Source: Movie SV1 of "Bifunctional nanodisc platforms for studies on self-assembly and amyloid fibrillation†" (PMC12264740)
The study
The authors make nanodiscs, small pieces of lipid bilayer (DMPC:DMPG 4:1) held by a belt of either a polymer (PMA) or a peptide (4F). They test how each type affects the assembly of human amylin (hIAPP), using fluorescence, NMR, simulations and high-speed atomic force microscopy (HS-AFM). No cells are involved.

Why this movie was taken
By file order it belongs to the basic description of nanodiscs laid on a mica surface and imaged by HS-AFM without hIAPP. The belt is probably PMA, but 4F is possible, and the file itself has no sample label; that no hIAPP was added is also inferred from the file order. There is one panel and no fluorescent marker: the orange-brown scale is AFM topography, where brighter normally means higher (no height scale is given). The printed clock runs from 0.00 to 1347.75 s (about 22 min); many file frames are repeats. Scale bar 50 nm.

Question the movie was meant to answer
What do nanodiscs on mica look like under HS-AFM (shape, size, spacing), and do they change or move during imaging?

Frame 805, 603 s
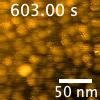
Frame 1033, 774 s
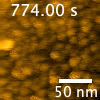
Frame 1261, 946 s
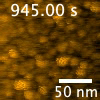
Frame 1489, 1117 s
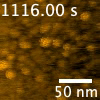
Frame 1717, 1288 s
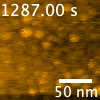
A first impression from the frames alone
A single smooth particle lands, hops about one disc width and leaves while its neighbours stay pinned. Seen: a rounded, smooth body about 12 nm wide is clear for a few scans (877-886 s), changes side of a fixed disc by about 12 nm, and is gone by 889 s. Neighbouring discs do not move, so drift and height offsets cannot explain it. Established: HS-AFM can catch particles exchanging between solution and surface, and can also push weakly held ones. Inference: this may be a disc or small vesicle sampling the surface, held briefly at another disc's rim. Contact lasting seconds with no visible addition of lipid would put a first limit on how readily a mobile disc fuses with an adsorbed one. It is the only clear independent motion in the movie.

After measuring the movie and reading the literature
A smooth particle briefly visits, hops, then leaves
Once in one film of tiny membrane discs, made after the amyloid peptide amylin had been added (not before, as first thought), a single smooth particle about 12 nm wide appears beside a fixed disc, shifts about 12 nm to a spot already held by a low disc, and disappears within about 13 seconds, with no visible growth of either disc; what the particle is remains untested.

Untested first: the cause. There is no trace and retrace pair, force series, height scale or label, so neither the particle's identity nor the tip's part in its motion can be settled. The count is one clean event in one of four nanodisc movies searched.

That event is real. A compact smooth body about 10 x 13 nm is beside a pinned disc at 877.5 s, is cut to a few scan lines at 879.75 s, lies at the disc's upper left edge from 882 to 886.5 s and is gone at 888.75 s. In coordinates fixed to the host disc it moves about 12 nm while neighbours stay still. It is the strongest short-lived feature found in the movie, 1.78 times typical tall-disc contrast against 1.49 for the next.

Its second position already held a low, dim disc. That patch reads 47 before, 168-204 during and 54 after, so the visitor rested on or against a disc that looks the same afterwards.

The setting needs correcting. Supplementary Fig. S3 prints the same field at 1326.00 s as PMA discs plus 1 µM hIAPP, and the SV7 caption puts peptide addition at 32 s, where this movie whites out. The visitor appears about 14 minutes after amylin was added. It could be a disc, a disc with peptide, a peptide cluster or debris.

Several measurements go against a stronger claim. The host is slightly lower afterwards (88 to 76, p=0.006). The smooth texture holds in three frames and fails in two. Two other sites show weaker excess in the same frames, and the blurred body at 1168 overlaps the visitor in time, so the arrival was not seen. A streaky bright spot at 610-616 may be another visitor, so 'the only independent motion' is not kept.

The likeliest reading is a weakly held disc-sized particle, perhaps nudged by the tip. The hop has components on both scan axes, which argues against simple dragging but does not exclude it. The fusion claim should go: bulk work on SMA polymer discs shows lipid exchange by collision within seconds, which need not change an outline.

SV2, SV6 and SV8 gave no equally clean case, but two are short and the detector is noisy. The paper does not mention the event. Particles exchanging at a surface are familiar in HS-AFM (established knowledge). The more useful result is the movie's identity: it is not a peptide-free baseline.

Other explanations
1. hIAPP oligomer or hIAPP-polymer/lipid cluster (about 20%). FOR: 1 µM hIAPP in the chamber; smooth in clean frames. AGAINST: nothing measured; size is that of a disc. Untested.
2. Tip-carried or tip-pushed debris (about 15%). FOR: one event only; cut scan lines; force unknown. AGAINST: compact in five sampled frames, two docking positions, displacement on both scan axes (10 nm fast, 7 nm slow). Not excluded without retrace.
3. Piece of the larger smooth body at the left edge (about 5%). FOR: both smooth, and that body is in view until about 889 s. AGAINST: it is about 50 nm away and far taller (269 against 129-160 units in the frames not cut short); no transfer seen.
4. The low satellite disc itself rising at 1177-1183 (about 3%). AGAINST: at 1171 the visitor lies left of the host while the satellite is still visible.
5. Noise, drift or offset (about 2%). AGAINST: strongest registered transient, neighbours fixed. FOR: weaker simultaneous excess at two other sites.

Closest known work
Nearest opened: PMC5381093 (passages). Bulk FRET and neutron scattering show SMA-polymer nanodiscs swapping lipids by collision, within seconds. Same: brief polymer-disc contacts. Different: ensemble, another polymer, no imaging; it also means that an unchanged outline does not exclude lipid exchange. Left as new: one filmed contact of a particle of unknown identity with adsorbed PMA discs.
Not opened, abstract only: PMC5698431 (HDL particles incorporating into bilayers by AFM), PMC10263143 (lipid exchange among Sulfo-DIBMA nanodiscs), PMC5339690 (fusion efficiency with nanodiscs and liposomes).
No paper found that films a nanodisc visiting another on mica; four searches only.

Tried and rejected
Visit rate: detector counts (about 3 per 100 s at 1x contrast in SV7, SV6, SV8; 35 in SV2) are dominated by disc flicker, scan bands and registration changes in the candidates viewed, so no rate is reported. The median registration correlation for the main movie came out undefined because of blank frames; registration near the event was checked in host coordinates instead.
'Contact limits fusion': dropped; n=1, identity unknown, and lipid exchange need not show.
1168 body as the arriving visitor: dropped, because its excess overlaps in time with the visitor.
'The only independent motion': not kept, because of the 610-616 spot and unviewed links.

